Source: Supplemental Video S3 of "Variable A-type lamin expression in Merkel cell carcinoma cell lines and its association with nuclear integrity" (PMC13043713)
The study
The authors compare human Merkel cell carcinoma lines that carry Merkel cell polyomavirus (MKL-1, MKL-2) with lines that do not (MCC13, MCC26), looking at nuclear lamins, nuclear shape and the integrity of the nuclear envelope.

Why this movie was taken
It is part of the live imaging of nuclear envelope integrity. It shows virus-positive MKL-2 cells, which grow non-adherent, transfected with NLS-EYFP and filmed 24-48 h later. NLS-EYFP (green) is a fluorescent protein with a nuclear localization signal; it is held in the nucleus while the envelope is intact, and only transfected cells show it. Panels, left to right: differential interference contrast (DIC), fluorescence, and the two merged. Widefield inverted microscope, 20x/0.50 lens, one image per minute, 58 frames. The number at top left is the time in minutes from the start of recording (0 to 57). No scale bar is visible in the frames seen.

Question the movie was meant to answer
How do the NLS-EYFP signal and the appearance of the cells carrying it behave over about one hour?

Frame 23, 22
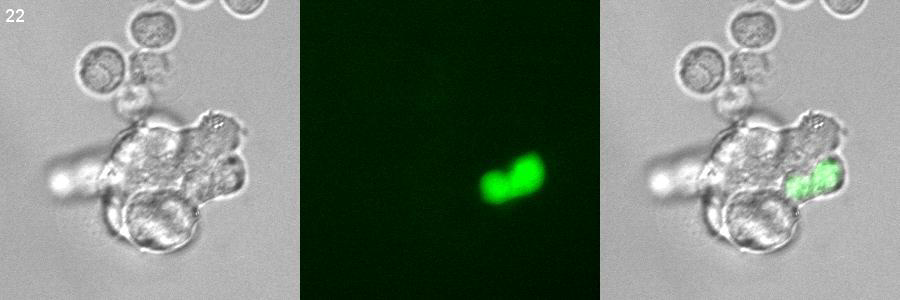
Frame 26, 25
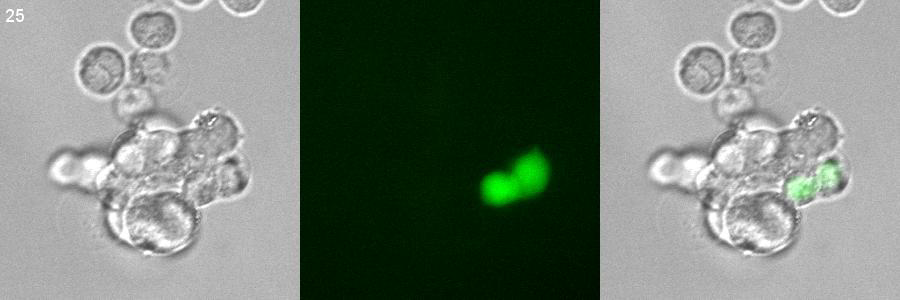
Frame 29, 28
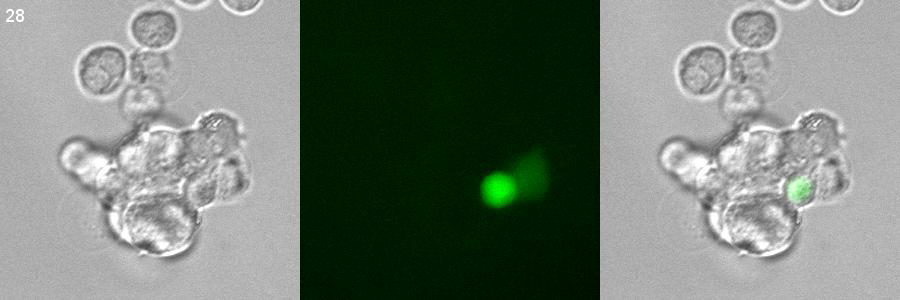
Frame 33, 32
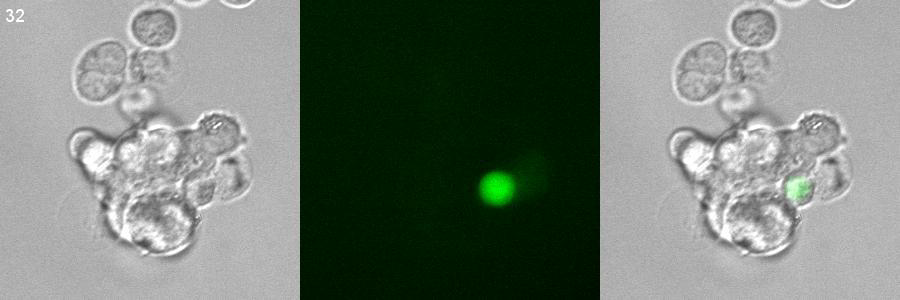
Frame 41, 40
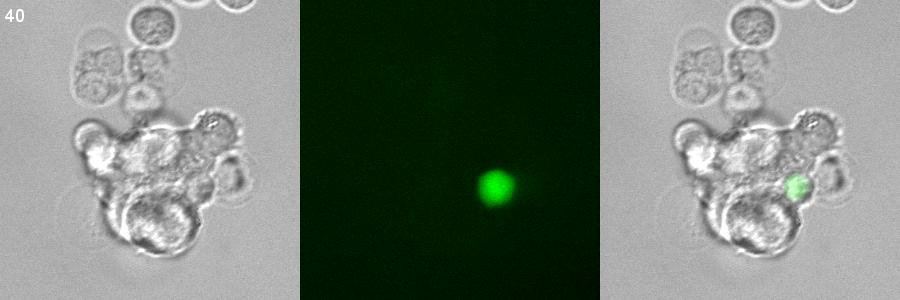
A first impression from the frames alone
Loss of nuclear containment occurs within a whole-cell lytic failure, not as a repairable interphase rupture. From frames 24 to 26 the reporter spreads toward the cell edge and forms a point while the DIC rim weakens and a clear crescent lifts. The signal drops abruptly between frames 26 and 27, fades to near background by about frame 40 and never returns to the nucleus. A pure nuclear tear should mostly conserve reporter within the cell. This event therefore probably should not be counted as an ordinary nuclear envelope rupture. The short spread-before-loss interval leaves open that nuclear containment fails first. Seen: timing, loss and swelling. Inference: lytic death and the order of membrane failure.

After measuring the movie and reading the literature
Leaking nucleus is part of a bursting cell
In one fluorescent Merkel cell carcinoma cell, swelling and spread of a nuclear marker begin together, then the cell loses the marker within about ten minutes; the paper already reports this as cell death, but dates the nuclear rupture about five minutes after the leak starts.

No death dye, cytosolic marker or unilluminated control exists in these movies, so outer-membrane leak, death mode and cause remain inferences. What can be counted is one MKL-2 cell that empties, one MKL-1 cell that leaks and swells without emptying, and two tracked virus-negative cells that do not empty permanently.

The first reader's observation is real. In the outer MKL-2 cell the nuclear marker spreads into the rim from about frame 24 while the DIC rim weakens in the same minute. Whole-cell signal then falls to 0.91, 0.67, 0.44 and 0.27 of baseline in frames 26-29 and about zero by frame 35, without return. It is a three-minute decay rather than one step. The inner labelled cell stays bright, so bleaching and focus fail as explanations.

The reader inferred that this is whole-cell lysis and probably not an ordinary nuclear rupture. The first half fits: in MCC13 a reversible rupture drops the nuclear peak about 40% with total signal nearly level, although a tracked circle gives falls of about 10%. The second half is too strong. After correcting clipped pixels, total reporter is unchanged at frames 24-25 while it already spreads. Nuclear containment therefore seems to fail about two minutes before the cell empties. In the MKL-1 movie, marker floods a swelling cell, yet about 80% of a clipped starting total remains at the end. That cell speaks against rapid emptying as a general feature of these deaths.

The source paper already reports lost signal, translucency, swelling and death, so the main finding is in print. It dates rupture at 28 min and says this induces death. In the pixels, leak and swelling start at clock 23-24, and 27% of marker is left at clock 28. Which of swelling and nuclear leak comes first cannot be resolved at one image per minute, so the paper's causal order is neither shown nor refuted.

One unlabelled neighbour also swells and turns translucent. This raises general culture or imaging stress as a trigger, but its nucleus cannot be scored, and two other cells stay intact.

Nearest opened work beyond the source is NETosis, where the lamina tears before the cell membrane, and early nuclear leak in apoptosis. What remains new is a timing correction in one cell and a contrast between two. I rate it low. Decisive tests: fast raw imaging with an impermeant DNA dye and a cytosolic marker, with unilluminated and untransfected controls.

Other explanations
1. Paper's reading: unrepaired nuclear rupture causes death (0.25). For: leak with conserved total precedes emptying by about 2 min in S3, and leak without emptying in S4. Against: swelling starts in the same minute as the leak, not after it; order of those two is unresolved.
2. Field-wide stress as trigger (0.4; compatible with the best explanation). For: 1 unlabelled neighbour swells in the same hour. Against: the inner labelled cell and the top cell stay intact; the neighbour's own nucleus cannot be scored, so it does not exclude a nuclear rupture there; no unilluminated control.
3. Nuclear swelling or leaky pores without a tear (0.2). Green passes beyond the stationary DIC nuclear structure, but 20x blur prevents separation.
4. Both membranes fail in the same minute (0.2). Weakened by the clipping-corrected conservation at frames 24-25; one-minute sampling limits it.
5. Bleaching, focus, display change (<0.03): rejected by inner and top cell.
6. Mitotic envelope breakdown (<0.03): no division figure, and the reporter leaves the cell.

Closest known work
Nearest: PMC13043713 (source; passages, Methods, Figs 7 and 8 opened). Same event, same death signs. Left as new: whole-cell signal, onset at clock 23-24 rather than 28, spread about 2 min before loss, and the S3/S4 difference.
PMC6138659 (passages opened): NETosis, lamin B1 layer tears at chromatin expansion, then the cell membrane ruptures. Same order; neutrophils and another programme.
PMC7184752 (passages opened): nuclear leak can be an early part of apoptosis. Same idea; not swelling death.
PMC7529418 (passages opened): lamin-deficient ruptures with NLS-reporter escape, usually repaired, linked to neuronal death. No lytic emptying in passages read.
PMC10657445 (passages opened; abstract): swelling activates NINJ1 to permeabilize the plasma membrane. Nuclear order not found.
PMC8657697 (passages opened): adenovirus raises nuclear permeability in lytic infection; different virus.
The paper's reference 26 (irreversible ruptures and death in small cell lung cancer) was not found or read, and may be closer.

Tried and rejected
Bleaching, focus, display change: rejected. Duplicate frames: none. First clipping repair was capped at 255, uninformative; redone uncapped and validated on artificially clipped frames, with one case over-recovering 15.2 where 7.6 was lost. Whole-cell DIC texture was too noisy to time onset. Bright-halo fraction for the unlabelled neighbour is confounded by a top-cell dip at frames 29-33, so texture area was used. S4 tracking failed to split the two labelled cells consistently: frames 17, 81 and 83 differ in segmentation and were excluded, and the lower cell partly contributes to other totals. S2 tracking: peak varies 50-122 and total 25-41, with falls near the image edge, so it shows absence of permanent loss but not conservation. Searches for NLS-reporter order in necrosis gave no direct match.

